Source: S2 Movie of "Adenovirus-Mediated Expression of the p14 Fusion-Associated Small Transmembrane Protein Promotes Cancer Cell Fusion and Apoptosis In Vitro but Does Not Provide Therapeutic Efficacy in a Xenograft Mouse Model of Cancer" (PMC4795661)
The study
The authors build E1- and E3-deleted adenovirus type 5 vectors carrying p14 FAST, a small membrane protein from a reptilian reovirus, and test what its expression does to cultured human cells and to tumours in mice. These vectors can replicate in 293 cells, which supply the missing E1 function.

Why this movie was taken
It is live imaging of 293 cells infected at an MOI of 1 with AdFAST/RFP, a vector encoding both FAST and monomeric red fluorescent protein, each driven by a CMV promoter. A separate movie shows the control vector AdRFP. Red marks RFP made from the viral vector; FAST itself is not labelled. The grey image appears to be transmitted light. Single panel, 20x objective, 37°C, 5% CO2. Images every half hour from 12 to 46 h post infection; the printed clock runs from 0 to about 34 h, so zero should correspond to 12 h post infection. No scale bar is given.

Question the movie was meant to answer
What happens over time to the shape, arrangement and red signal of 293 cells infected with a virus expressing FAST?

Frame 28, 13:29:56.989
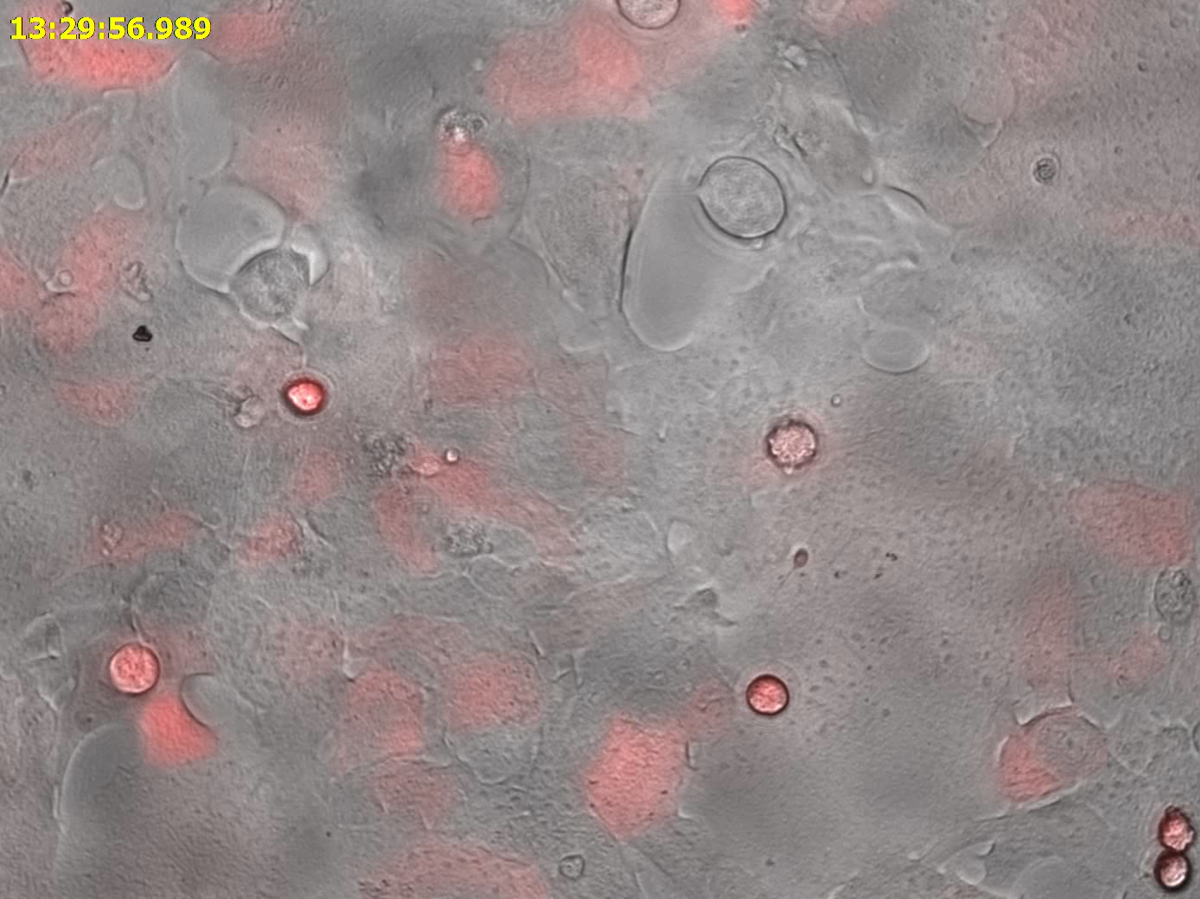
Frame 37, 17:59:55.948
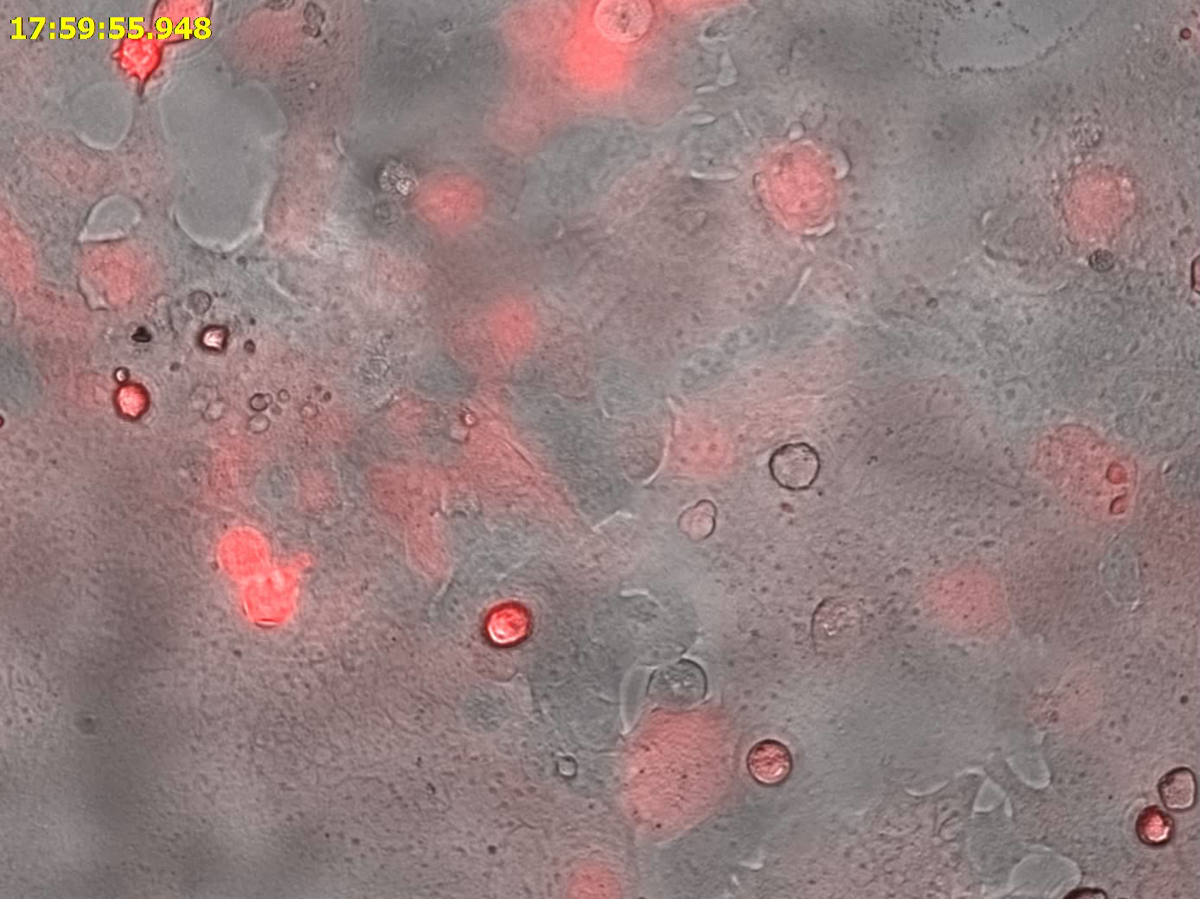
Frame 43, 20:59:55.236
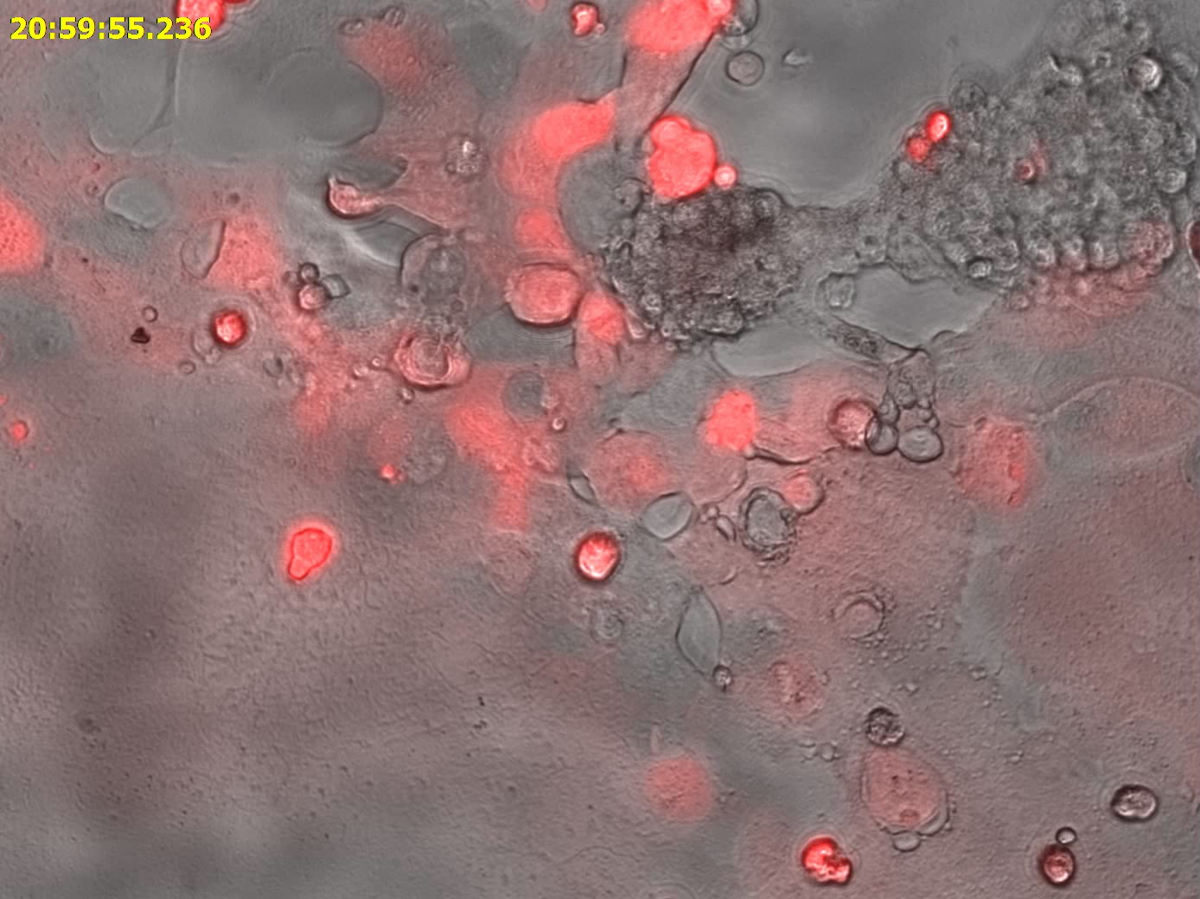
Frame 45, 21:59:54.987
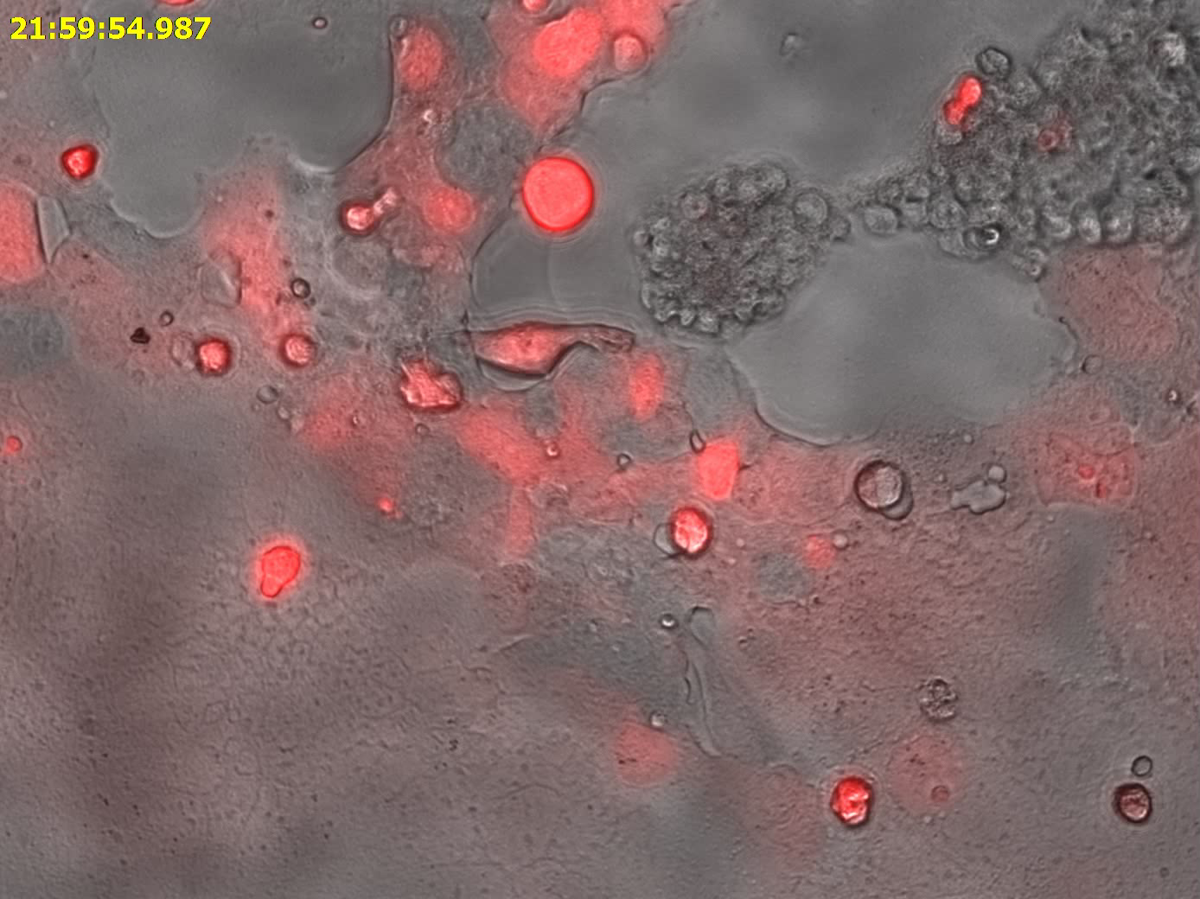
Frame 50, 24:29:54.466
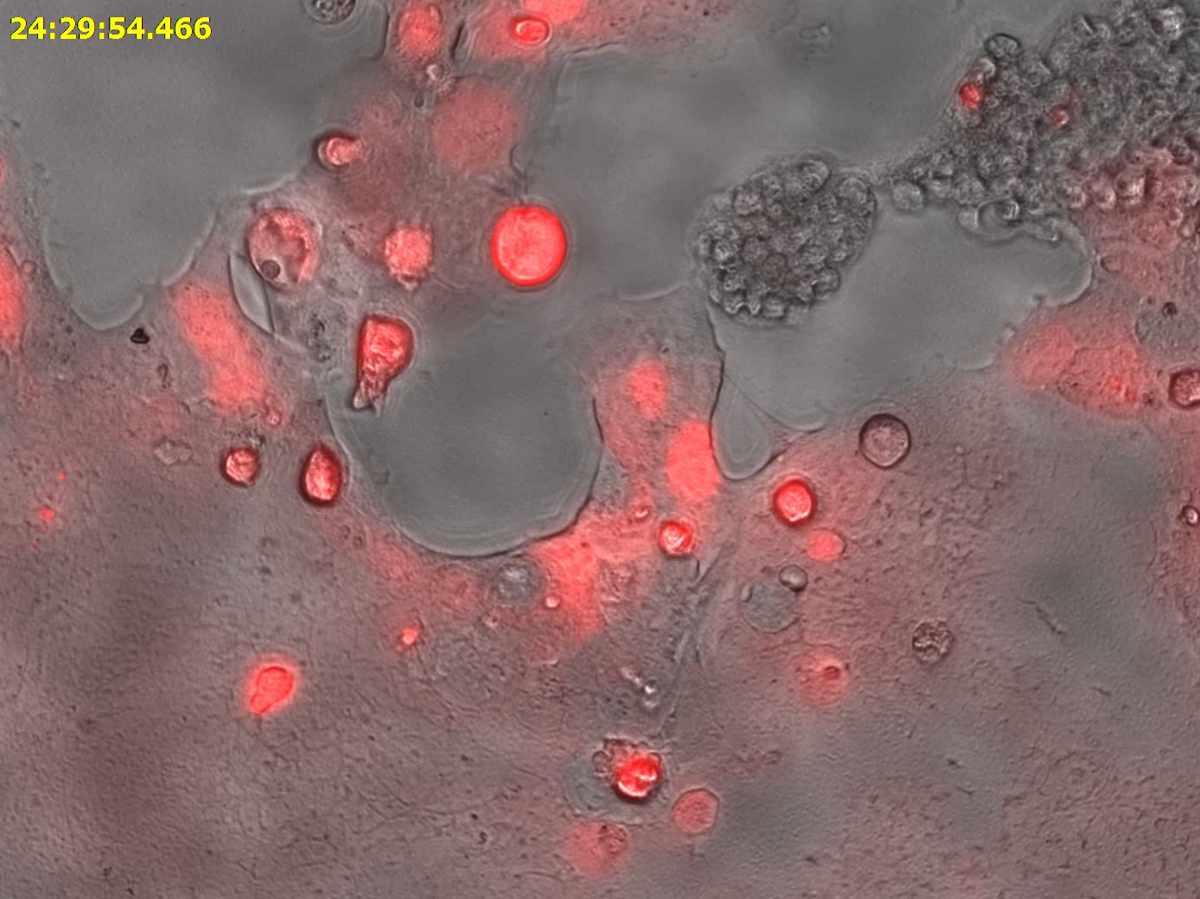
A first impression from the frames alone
RFP loss precedes and marks the part of the sheet that collapses first. The frames, with the intensity readings in the notes, show the upper-right layer losing more than half its haze at about 16-17.5 h while still spread. It becomes granular from about 18.5 h and is a knobbly mass by 20.5-21 h. The neighbouring expanse also loses RFP as it condenses, although condensation alone should concentrate it. RFP-rich layer elsewhere stays attached for about 8 h longer. I infer that membrane permeability or energy failure may come before detachment here, making early RFP loss a predictor of which patch fails. The alternative is dilution: upper centre gains RFP as upper right loses it, so the first loss may be export into a newly joined syncytium and only the second a leak.

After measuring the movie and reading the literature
Dye loss accompanies collapse; it does not predict it
In one movie of virus-fused human cells, the clear loss of red protein from the first patch to fail came as it collapsed, the patch's earlier dimming was matched by a gain next door, and 25 of 34 areas that dimmed early did not fail early.

What would settle this cannot be run: there is no permeability dye, ATP or caspase reporter, and no second AdFAST movie. The predictor test that could be run within this field came out against the claim: of 34 tiles whose red dipped by at least 40%, 25 did not fail early.

The first reader saw the upper-right layer of fused cells dim, then collapse, and proposed that early RFP loss marks the patch that fails first. Dimming and collapse are both real. One upper-right point fell from 19.5 to 3.5 while still spread, but the whole area fell only 32%, and in none of 500 shifted boxes did it halve. The area then held level until collapse. Next door, red rose by about as much as was lost (ratio 1.08, range 0.72-1.85), leaving the combined region unchanged (1.01, range 0.94-1.11). Boundaries faded at the time. Dilution into newly joined cells fits, although RFP synthesis, open edges and rounding cells mean that a small leak is not excluded.

The large loss comes with collapse. Upper centre was reddest in its last spread frame, then lost about 75% of its red over 1.5 h while condensing; the right-hand polygon halved in 30 min. The combined region fell to 0.39. About a quarter of the upper loss could have passed to the sheet below. A rounded neighbour stayed bright. Membrane lysis is the simplest inference. Against it, the right-hand polygon read red again at frame 50, which I attribute without test to red sheet at its lower edge, and focus changes at frames 41-42.

The bottom-left sheet is the clearest counterexample: as a box it dimmed 41% in the same hours, then refilled and stayed until frames 59-62 in 7 of 7 tiles. Dipped tiles did fail early somewhat more often (9/34 against 9/100), but neighbours are not independent and two of the nine lie outside the event. The AdRFP control has similar dips (15/149 tiles).

The source text passages read, Figs 1-4 and S1 Fig show fusion, spheres, metabolic activity, LDH and caspase data, not this timing. Lytic death of p14 syncytia is already published, as is rupture of spike syncytia. What is left is one example of RFP loss timed to collapse, in a field where other sheets later retract with red brightening. It is of modest interest.

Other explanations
(A) Early leak or energy failure that predicts collapse (first reader): 10%. For: tiles dipping >=40% reached floor by f46 in 9 of 34 against 9 of 100 (naive Fisher p=0.017). Against: 25 of 34 dipped tiles did not fail early; only 7 of the 9 belong to the upper-right/upper-centre event and 2 are at the top left, and neighbouring tiles are not independent, so p is not valid; 7 of the 16 early-failing tiles in the event dipped; rank correlation -0.14, p=0.10; bottom-left dipped more as a box and outlived it by roughly 9 h.
(B) Thinning, movement or local contraction of red cells out of the haze: 25% as main cause of the first dip. For: round red bodies brighten at f35-41 and a cell-free bay opens at the top by f39-41. Against: upper-centre haze rises diffusely.
(C) Bleaching, focus or display artefact: 5%; whole-field red rises.
(D) At collapse, drainage into the lower sheet instead of medium: 20%. For: lower box 68.4 to 79.9 (f42-45). Against: upper box 89.2 to 39.6, so the pair loses 157.6 to 119.5, leaving about a quarter of the upper loss accountable by gain below.

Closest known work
Nearest: PMC11770199 (opened, passages): p14 syncytia enlarge, shrink and die by apoptosis plus GSDME pyroptosis, with time-lapse; same fusogen, plasmid/MSC delivery. Left as new: only a single example in 293 cells timing RFP loss to within about 0.5-1.5 h of collapse, and the contrast with a red-retaining sheet.
PMC8384103 (opened): spike/ACE2 syncytia grow then rupture with LDH release, ATP fall and caspase-3/7 activity. Same lytic end; different fusogen, bulk readout.
PMC4795661 (source, opened): bulk LDH and caspase; cites an earlier report of apoptosis-dependent permeability with p14, which I did not open.
PMC5095592 (opened): AdFAST in mouse cells, bulk LDH. PMC7244324 (opened): p14 fusion with cytoplasmic mixing; supports dilution as possible. PMC6931088 (opened): review of syncytia in oncolytic therapy; nothing on this timing in the passages read. PMC8720079 (abstract only): GSDME permeabilisation in secondary necrosis.

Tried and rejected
Global bleaching or gain step for the first dip: not seen. Dip as predictor: weak, non-independent enrichment (9/34 vs 9/100) with 25/34 failures of prediction. RFP level at f30-33 or f36-40 against failure time: rho 0.08 and 0.11, not significant. Net loss from the combined region at f34-36: median none, range 0.94-1.11 in 500 jittered boxes; a small leak cannot be excluded. The same measure detects the later loss (0.39), so it can see one. The tile rule leaves 57 of 150 tiles unscored as never clearing, includes clock-side/top-left gaps, and cannot separate cleared cells from grey dead mass.

